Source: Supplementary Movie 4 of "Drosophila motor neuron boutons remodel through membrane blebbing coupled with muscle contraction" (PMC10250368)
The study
The authors film the neuromuscular junction of live, partly dissected third-instar larvae, where motor neuron endings carry round swellings called synaptic boutons on the muscle. They ask how the endings change shape after strong activity, usually driven by high-potassium saline.

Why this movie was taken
Optogenetics was used as an alternative to high potassium. Motor neurons express the red-light-activated channel CsChrimson and the membrane marker CD4-Tomato (OK6-Gal4 driver); the single grey channel shows the neuronal membrane. Muscle is not labelled. Red light was given in three 2-min periods (3 s on, 3 s off) separated by 10-min rests, and spinning disk imaging began right after the third. Larvae were not anaesthetised, so the preparation can move. An arrow drawn by the authors marks the site of interest. The printed clock runs from 00:00 to 47:33, apparently min:s, about 9 s per frame. Scale bar 2 µm.

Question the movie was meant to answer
After light-driven activation of motor neurons, does the shape of the nerve ending change at the marked site, and if so how and how fast?

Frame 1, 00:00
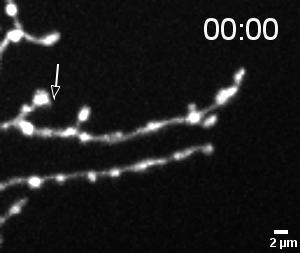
Motor axons end on the larval muscle as branched strings of boutons, swellings that hold synaptic vesicles and release glutamate onto the unlabelled muscle fibre pressed around them. CD4-Tomato outlines only the neuron's membrane, so the beads along each branch are boutons and the thin links are the neurite between them. In a growing larva the arbor adds boutons to keep pace with the enlarging muscle, and in other work intense activity can produce new ones within minutes, often initially without a full postsynaptic apparatus. Here red light opened CsChrimson, a cation channel that depolarises the neurons directly, in three bouts. The experiment asks whether that activity remodels the ending without a high-potassium bath.

The arbor now looks intact just after the third bout, with continuous branches and no general swelling or fragmentation. Several boutons, each around 1 to 2 µm across, sit off the main axis, including one on a thin neck. These could be activity-induced or older, because no frame precedes stimulation. The arrow points to the edge of a bouton ending a short side branch, where no separate outgrowth is resolved beyond its margin. That membrane is the baseline for judging any later change, and muscle contraction could shift the whole arbor without reshaping it.

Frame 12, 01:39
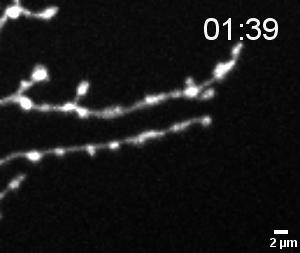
The ending has not yet remodelled. Instead, the muscle or surrounding tissue is probably carrying the whole arbor, as expected in an unanaesthetised larva. All the branches travel about 3.5 µm in the same direction, hardly at all in the first half minute and mostly after about 00:54, while the order of boutons and their links stays the same. The branches also end slightly closer together, which fits mild tissue shortening or tilt, though passive drift of the preparation could contribute.

At the marked bouton, the membrane keeps its rounded outline and short connection to the branch, and no new bouton separates from its edge. The faint irregularity on its outer margin was already there at the start. One side bouton near the far end of the upper branch now shows a dimmer centre inside its membrane rim, more likely a shift in focal plane than swelling. Any activity-driven growth here therefore does not appear within the first 100 s of imaging.

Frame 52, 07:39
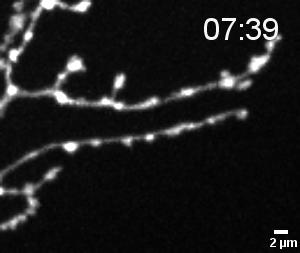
The motor neuron has still not put out a new bouton nearly 8 min into imaging, although the whole arbor has travelled about 5 µm further. The branches move together and gradually faster, while spacing between boutons along each branch stays nearly constant. This favours passive drift or slow relaxation of the tissue over muscle shortening, more strongly than my last note allowed. The proximal branches that appear were carried into view, not grown.

The tissue is not perfectly rigid, though. The marked bouton moves about 0.5 µm farther from its parent branch, to 5.0 µm, while the two long branches come about 0.4 µm closer. The side branch could be stretching, but a slight roll of the curved muscle surface would do the same.

A small corner on the bouton's distal margin, present from the first minute, shows no measurable lengthening until about 06:00. It then reaches about 0.1 µm farther, to 1.8 µm from the bouton's centre. This could be a tiny membrane protrusion, but it is near the resolution limit.

A broad, mottled stretch of the upper branch now looks narrower, and the side bouton near its far end has lost its dim centre. Both probably reflect a changing focal plane or tilt, so neither is good evidence of remodelling.

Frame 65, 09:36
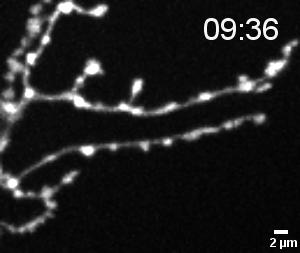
The motor neuron keeps its arbor essentially unchanged through about nine and a half minutes of imaging. The whole ending is still carried by the tissue, about 2.5 µm at a nearly steady pace. Boutons on both long branches keep their spacing to within measurement error, which again fits passive drift better than a contraction of the muscle.

At the marked bouton, the side branch and its small intermediate swelling keep their proportions. The distal point persists throughout and looks slightly more knob-like from about 09:18, but it gains no clear length. Because it travels with the bouton, it is probably real membrane rather than background, perhaps a small actin-supported protrusion. It has no resolvable neck or swelling head, so it cannot yet be called a new bouton.

The drift also brings in more proximal neurites, showing that the lower long branch and the short looped branch converge near one bright bouton. The dimmer beads beside the upper branch may belong to another neurite at a different depth.

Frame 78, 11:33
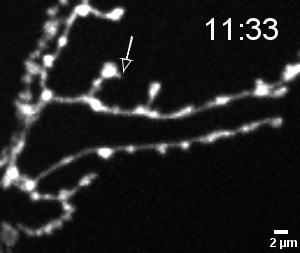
The motor neuron may be starting a small outgrowth at the marked bouton. The distal point, a blunt corner at 09:36, is by 11:33 a fainter, narrower projection, its tip about 1.9 µm from the bouton's centre. That is under 0.1 µm more than at 09:36 but about 0.2 µm more than in the first minutes, while the opposite edge of the bouton has moved in slightly, so the projection itself has lengthened. The gain is close to the resolution limit, and tilt or focus could still contribute. The bouton and its beaded side branch otherwise change little. Local actin assembly or pressure pushing membrane out are both possible, and a membrane marker cannot separate them. It still has no swollen head, so it is not yet a bouton. The authors' arrow returns from 10:30 at this tip, but that is their judgement, not independent evidence.

The rest of the arbor is carried another 2.5 µm at a steady pace with its bouton spacing preserved, so tissue drift continues. It brings into view a proximal neurite that appears to link the upper and lower branches, which probably share a parent axon.

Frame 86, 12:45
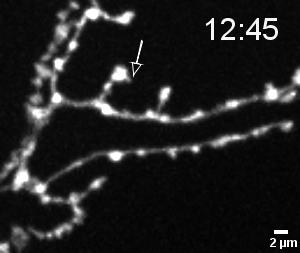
The motor neuron holds the small outgrowth at the marked bouton and does not measurably extend it over these 72 s. The faint projection persists on the distal margin and travels with the bouton, its tip just under 2 µm from the bouton's centre. That differs from 11:33 by less than 0.05 µm, which is equally compatible with a pause or with the same very slow extension as before. Its persistence makes a passing focus flicker less likely. The projection has no swollen head, so the neuron has not made a new bouton here. The parent bouton looks slightly more angular, a change too small to separate from tilt. The outgrowth could be held by actin or be pushed out by pressure, but the membrane marker cannot tell these apart.

The tissue carries the arbor another 1.5 µm or so at much the same pace, with bouton spacing preserved. This drift exposes more neurites converging on the bright proximal bouton, so the ending may be fed by several neurites rather than the single parent axon I suggested.

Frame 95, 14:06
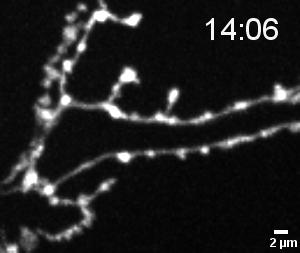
The motor neuron keeps its small projection at the marked bouton and perhaps lengthens it very slightly, without turning it into a bouton. The tip averages about 2.0 µm from the bouton's centre over these 81 s, some 0.05 to 0.1 µm more than at 12:45, and it moves with the bouton. After the authors' arrow disappears, by 13:30, the projection still stands clear on the distal margin, so the arrow was not creating or exaggerating it. It looks a little crisper by 14:06, but so do beads elsewhere on the upper branch, so focus contributes to that look. A protrusion like this could be supported by actin, or could be a small membrane bleb; its narrow, headless form slightly favours the first, but that is a guess.

The parent bouton keeps its size, so there is no sign of membrane being redistributed, while it sits slightly farther from its branch, about 5.4 µm. The tissue carries the arbor another 1.2 µm or so, slightly more slowly than before, with bouton spacing along the branches unchanged, as expected if passive drift is easing.

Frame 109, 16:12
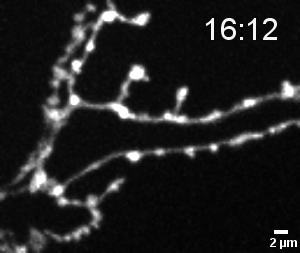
The motor neuron still holds its small projection at the marked bouton, with no clear further lengthening over these two minutes. Its tip stays about 2.1 µm from the bouton's centre. The end looks slightly more dot-like by 16:12, but it has neither a resolvable neck nor a growing head, so the neuron has not yet made a new bouton here. The protrusion may be braced by actin, or be a bleb that has stopped expanding; a lack of growth does not choose between them.

The larger change is in the side branch. The marked bouton moves about 0.4 µm farther from its parent branch, to 5.8 µm, as the intermediate swelling between them smooths out. The stalk of the neighbouring side bouton also lengthens slightly, and the two long branches come closer by about 0.2 µm. Changes shared in this way point to a roll of the curved muscle surface rather than membrane flow at one site. Along the main branch, bouton spacing is preserved. The tissue carries the ending only about 1.3 µm, more slowly than before and with a slight rotation, which supports easing passive drift.

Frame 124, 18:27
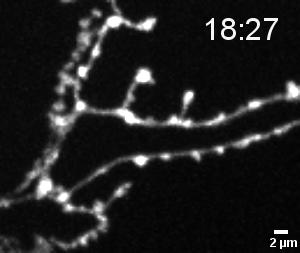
The motor neuron still has not turned its small projection into a bouton, and the dot-like tip noted at 16:12 has not developed into a head. By 18:27 the projection is a blunter, triangular point on the distal margin, its tip just under 2.0 µm from the bouton's centre, about 0.1 µm shorter than around 16:12. That is near the limit of measurement, but it is certainly not the growth expected of a swelling bouton. A slowly fluctuating protrusion fits, whether its support is actin or pressure, neither of which was imaged.

The side branch continues to lengthen as seen from above: the marked bouton moves another 0.3 µm from its parent branch, to 6.1 µm. The link looks thinner just below the bouton, leaving its intermediate swelling as a small lateral bump. The parent bouton does not visibly enlarge, so membrane transfer is unsupported. The two long branches keep drawing together, so a roll of the muscle surface is the likelier cause.

The tissue carries the marked bouton about 1.1 µm. The proximal side moves slightly more than the distal branches, so slow rotation continues while bouton spacing along the main branch stays the same.

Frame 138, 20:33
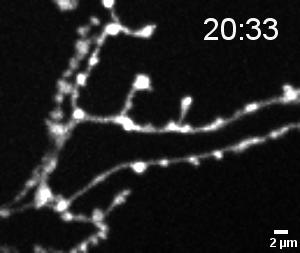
The motor neuron still makes no new bouton at the marked site, and its small projection is slightly shorter than it was. Over these two minutes its tip averages about 1.9 µm from the bouton's centre, some 0.1 µm less than in the preceding interval. The point stays distinct on the distal margin until at least 19:48, then looks fainter at 20:33, leaving little more than a corner on a squarer bouton. The shortening spans the interval, but the dimming is brief and a focus change could mimic it. Slight retraction would fit a fluctuating protrusion better than a bouton in formation. The parent bouton does not measurably enlarge, so this is not evidence that membrane has been reabsorbed.

Another bouton, at the far end of the upper branch, shows its small side bump more separately by 20:33. The bump was already there earlier in the interval and tilt could expose it, so this is not a new bud. The tissue carries the marked bouton another 0.9 µm or so and the proximal side slightly more, continuing the slow rotation.

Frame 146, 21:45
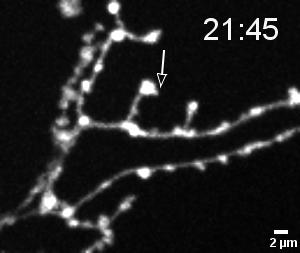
The motor neuron has not withdrawn its small projection. The point at the marked bouton is distinct again by 20:42, one frame after it looked almost lost, so the dimming at 20:33 was most likely a brief focus change. The tip then stays about 1.9 µm from the bouton's centre, the same slightly shortened length as over the previous two minutes.

The shape does shift slightly. By 21:36 to 21:45 the narrow spike has become a brighter wedge with a broader base, merging with the bouton. Membrane may be filling in behind the tip, as could happen if pressure or actin widens the base, but tilt could do the same, and there is still no neck or head. The authors' arrow returns here from 21:18.

The tissue carries the marked bouton about 1.1 µm in 72 s, roughly twice the recent rate, and the proximal side slightly more. The drift is therefore no longer easing, though spacing between neighbouring boutons is preserved.

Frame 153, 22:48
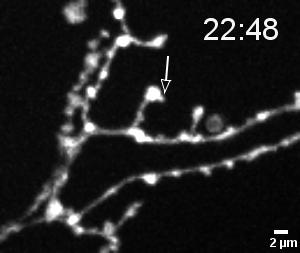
The motor neuron keeps its small projection at the marked bouton but does not build on it. The tip stays about 1.9 µm from the bouton's centre, unchanged from the last note. Its base narrows by 22:03, looks broad again at 22:12, then becomes a dimmer, thinner point beside a rounder bouton by 22:48. The membrane filling I suggested at 21:45 therefore did not last; small fluctuations in the projection or changes in focus or tilt explain it better. With no neck or growing head, there is still no new bouton.

A dim, round body about 2.4 µm wide appears at 22:39 and lies beside the upper branch at 22:48. If it is one object, it crossed about 12 µm in 9 s, far too fast for neurite growth, so it is probably a floating vesicle or cell fragment rather than a bouton.

The tissue carries the arbor about 1.2 µm in 63 s, with bouton spacing preserved, so the faster drift continues.

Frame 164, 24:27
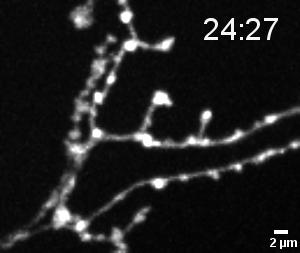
The motor neuron still keeps its small projection at the marked bouton without making a new bouton. The point stays attached and thin until 23:42, looks brighter and broader at 23:51, narrows again at 24:09, and is a solid wedge by 24:27. Its tip averages about 2.0 µm from the bouton's centre, perhaps 0.1 µm more than around 22:00 and back within its earlier range, so the dim, thin look at 22:48 was not a lasting retraction. Small membrane fluctuations could produce this, but so could focus, since another side bouton on the upper branch also looks rounder and crisper. The projection has no neck or swelling head, and its parent bouton does not measurably change size.

The dim round body is gone by 22:57, having shown in only two frames, and leaves the neurites beside it unchanged, which supports a free-floating fragment. The tissue carries the arbor about 1.3 µm in 99 s, somewhat more slowly than just before, with bouton spacing preserved.

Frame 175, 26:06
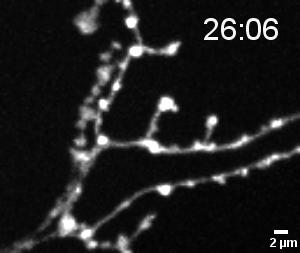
The motor neuron's small projection now looks more like a knob on the marked bouton, though it is not yet a new bouton. It stays a wedge merged with the bouton for most of these 99 s, and is still blunt and broad-based at 25:48. By 26:06 a shallow notch separates a dot, well under 1 µm across, from a rounder parent bouton. The tip lies about 1.9 to 2.0 µm from the bouton's centre, so any lengthening is within measurement error.

A head forming by pressure or membrane delivery would first look like this, but so would a small tilt. The separation is clear only at the end, and the dot-like tip at 16:12 did not last, so persistence is the test. The parent's rounder outline could mean membrane shifting into the knob, but its size does not measurably fall.

The tissue carries the marked bouton about 1.1 µm and the proximal side about 1.4 µm, so slow rotation continues, with no clear remodelling elsewhere.

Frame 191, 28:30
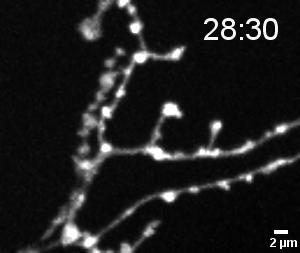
The motor neuron keeps the knob on the marked bouton, so the knob passes its first persistence test, though it is not yet a new bouton. The notch separating it from the parent looks shallower at 26:33 to 26:42, is clear again at 27:36 to 27:45, and is still present, if shallow, at 28:30, when the parent looks squarer. Averaged over either half of the interval, the notch is equally deep. The tip stays about 2.0 µm from the bouton's centre, so the outgrowth has kept its head without measurably lengthening or shrinking.

A bouton filling quickly with membrane or cytoplasm should enlarge its head, and this one does not. The frame-to-frame changes in outline look like small fluctuations of a standing protrusion, or one viewed at changing tilt and focus. The parent's outline also alternates between round and square, so its rounder look at 26:06 was no sign of membrane shifting into the knob.

The tissue carries the marked bouton about 1 µm and the proximal bouton somewhat more, continuing the slow rotation, with no lasting remodelling elsewhere.

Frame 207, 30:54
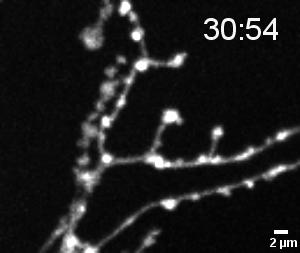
The motor neuron carries the knob on the marked bouton through this interval, still without building it into a clear new bouton. The small lobe stays attached with a notch between it and the parent, about as deep as before, so the head has now lasted nearly five minutes. Its tip stays about 2.0 µm from the bouton's centre. The lobe becomes dimmer by 30:54, when the parent looks rounder without measurably changing size; other boutons dim slightly too, so this need not be a retraction.

A rapidly filling bud should enlarge; this still fits a short standing protrusion that fluctuates, or one seen at changing tilt. A bouton on another side branch carries a similar pointed tip throughout, so such projections are not unique to the marked site.

The tissue carries the marked bouton about 1 µm and the proximal branch point about 1.5 µm. The marked bouton moves another 0.2 to 0.3 µm from its parent branch, to 6.7 µm, and spacing near the branch point alters slightly, which suggests mild local tissue deformation or tilt, not neurite growth.

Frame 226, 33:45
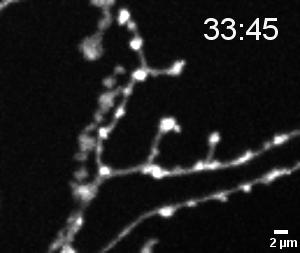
The motor neuron holds the knob on the marked bouton as a lasting structure and begins to extend it again. The lobe stays attached and recognisable through these 171 s, and the notch between it and the parent deepens slightly. By 33:45 it is a brighter, more distinct dot with its tip about 2.1 to 2.2 µm from the bouton's centre, some 0.1 to 0.2 µm farther than at 30:54. The gain is small, but the opposite edge of the bouton does not move outward and the neighbouring side bouton does not elongate, so a simple shift in focus is a poor explanation. Because the separate lobe has now lasted about seven and a half minutes, the fading I noted at 30:54 was probably not a retraction. The neuron may be slowly shaping a small head. The parent's outline does not measurably shrink and the change takes minutes, so sudden filling is excluded; slow extension by actin or by weak pressure both remain possible.

The pointed side bouton nearby keeps its form. The tissue carries the marked bouton about 1.2 µm and the proximal branch bouton about 1.8 µm, continuing the slow rotation.

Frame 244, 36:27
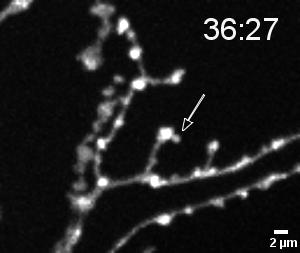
The motor neuron is now pushing the knob away from the marked bouton, giving the most bud-like shape so far. The lobe stays attached through these 162 s. It looks dimmer and more pointed at 34:12, elongates by 36:00, and by 36:27 is a rounded dot with a clearer constriction behind it. Its tip lies about 2.3 µm from the bouton's centre, against 2.1 to 2.2 µm at 33:45. That continues the direction of the last note, and neighbouring side boutons show no matching change, so tilt alone is less convincing. The authors' arrow returns here from 34:12.

The extension is slow and local, and the parent does not clearly shrink. Slowness does not identify the force: in another movie of this study, made after high potassium, a bouton swells as a smooth sphere from about 2 to nearly 4 µm over some 14 min. Here the head stays under 1 µm across, so this could be an early bouton or a headed filopodium-like protrusion; a membrane marker cannot say whether it holds actin or vesicles.

The tissue carries the marked bouton about 1.4 µm, with the distal branch moving less, so slow rotation continues.

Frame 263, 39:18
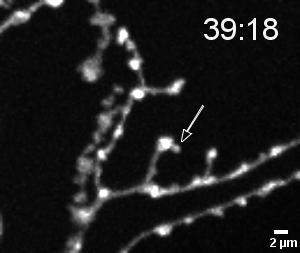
The motor neuron continues to extend the small headed outgrowth on the marked bouton, slowly, over these 171 s. The lobe stays attached throughout, looks dimmer and more finger-like from about 37:21 to 38:24, and is again a rounded dot behind a constriction by 38:51 to 39:18. Its tip now lies about 2.4 µm from the bouton's centre, roughly 0.1 µm farther than at 36:27, and the constriction behind the head deepens. The alternation between finger and dot is superimposed on this trend and could be small shape fluctuation or tilt.

The outgrowth keeps or slightly gains membrane signal while most boutons slowly dim, so it is probably acquiring membrane. The parent bouton keeps its outline but its brightest core shrinks a little; since other boutons dim as well, bleaching or focus may explain this, and transfer of membrane from the parent is unproven. A slowly growing bud and a lengthening filopodium-like protrusion both fit, with its internal support unseen.

The tissue carries the marked bouton about 1.4 µm, the proximal end slightly more and the distal branch about 1.1 µm, so slow rotation continues, with no lasting remodelling elsewhere.

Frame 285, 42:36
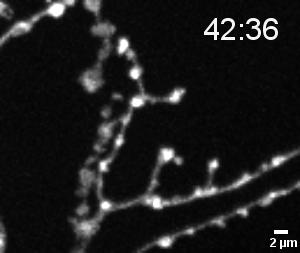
The motor neuron lengthens the headed outgrowth on the marked bouton a little further and gives it a more distinctly bud-like form. The head looks finger-like and partly merged at 39:54, then is a rounded knob at 42:00 and 42:36, with a narrow, dimmer link to the parent. Its tip reaches about 2.5 to 2.6 µm from the parent's centre, another 0.1 µm or so. Including blur, the head is about 1 µm across, so "under 1 µm" in my earlier notes was probably too low. Its membrane signal no longer rises, so the lengthening looks more like the head moving out on a thinner link than like swelling. The parent keeps its outline, though its bright core shrinks further as other boutons also dim. A slowly maturing small bouton now seems somewhat likelier than a plain filopodium, but vesicles, actin and pressure remain unseen.

The neighbouring side boutons keep their form. The tissue carries the marked bouton about 1.6 µm, the proximal junction about 1.8 µm and the upper branch point about 1.2 µm; this slight spreading suggests mild tissue stretch or tilt rather than neurite growth.

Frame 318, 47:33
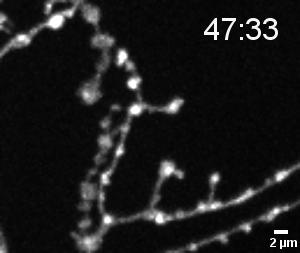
The motor neuron ends the movie with its headed outgrowth still attached to the marked bouton, and has stopped lengthening it. The tip stays about 2.6 µm from the parent's centre. The head becomes more finger-like from 43:30 to 45:54, then is a small, slightly blocky knob behind a dimmer link by 46:48 to 47:33. The constriction behind it persists, so the bud-like form of 42:36 is kept, with fluctuations in outline, rather than lost.

Over 47 min, this site has gone from a rounded margin to a small headed projection, with roughly 0.9 µm of net lengthening. It came in two phases: about 0.35 µm in the first 15 min, a slight loss around 20 min, then about 0.55 µm between roughly 31 and 43 min. Slow, intermittent extension excludes sudden filling but does not separate actin support from a slow, pressure-driven bleb. The outgrowth may be an immature bouton or a stabilised protrusion, and the light cannot be named as its cause from this movie alone.

The tissue carries the marked bouton about 2 µm but the upper branch point only about 1.1 µm, so mild deformation or tilt continues, without clear remodelling elsewhere.

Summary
Larval motor neurons contact muscle through strings of boutons, swellings that release glutamate, and can add boutons as the muscle grows or after intense activity. CsChrimson depolarised these neurons before filming; CD4-Tomato then reported their membrane. The arbor stayed intact while tissue drift carried it along. At 00:00 the marked bouton had a rounded margin with at most a faint corner. From about 06:00 the corner lengthened slowly into a narrow projection, gaining about 0.35 µm by 15 min, then shortened slightly around 20 min. A notched head appeared at 26:06 and persisted. From about 31 to 43 min it moved outward by another 0.55 µm or so while the constriction behind it deepened; it then stopped lengthening and remained attached at 47:33. This slow, intermittent change excludes sudden filling but does not identify the force. Blebs are pressure-driven and at first lack filamentous actin (PMC3989058), and another movie in this study shows a bouton swelling as a smooth sphere over many minutes, so slowness alone does not favour actin. The tissue also rolled or deformed slowly, changing distances across the branches more than along the main one.

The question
Yes, the ending changes shape at the marked site: the neuron makes a small headed outgrowth that resembles an early bouton. Lengthening is detectable from about 6 to 10 min, and a lasting head from about 26 min. The tip moves from roughly 1.7 µm from the bouton's centre at the start to 2.1 at 15 min, 2.0 at 30 min and 2.6 from 43 min on, while the bouton's opposite edge stays put. Compare 00:00 (no resolved outgrowth), 14:06 (projection), 30:54 (notched lobe) and 47:33 (head on a link). In other larvae in high potassium, a filopodium grew in 1 to 5 min and formed a bouton by 7 to 10 min (PMC6709223), so this site is slow. Early steps are near the resolution limit, and tilt affects outline; a neighbouring stalked bouton did not elongate, which argues against tilt or focus alone. The movie does not show that light caused the change: it has no pre-light view, and an unstimulated movie from the same study also shows small knobs forming within about 15 min, though with a different driver. Nor does it show that the outgrowth is a functional bouton.

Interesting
1. The marked bouton moves away from its parent neurite, from about 4.5 µm at 00:00 to 6.2 at 21:45 and 7.0 at 47:33, as the swelling between them flattens. A neighbouring bouton's stalk also lengthens, from 3.2 to about 3.8 µm, while the gap to the lower branch closes from 7.9 to under 6 µm. Spacing along the main branch changes by only a few per cent. A roll of the curved muscle surface explains this better than growth of one side branch. Confidence is high for the distances, moderate for the cause. Three-dimensional tracing with a muscle marker would test this.

2. The proximal link between the upper branch points lengthens by about 20%, mostly after 30:54, while the neighbouring stretch of the main branch gains only about 4%. This suggests uneven tissue strain or tilt, with moderate confidence. The late extension of the outgrowth overlaps with this strain. Tracking muscle sarcomeres would separate strain from tilt; controlled stretch could test whether strain promotes outgrowth.

3. Dimmer, often broader boutons run beside the bright string. They could belong to a second motor neuron type, with big (Ib) boutons beside small (Is) ones (PMC6385990), or lie at another depth. Confidence is low. Discs-large staining and type-specific drivers would identify them and show whether the two types remodel differently.

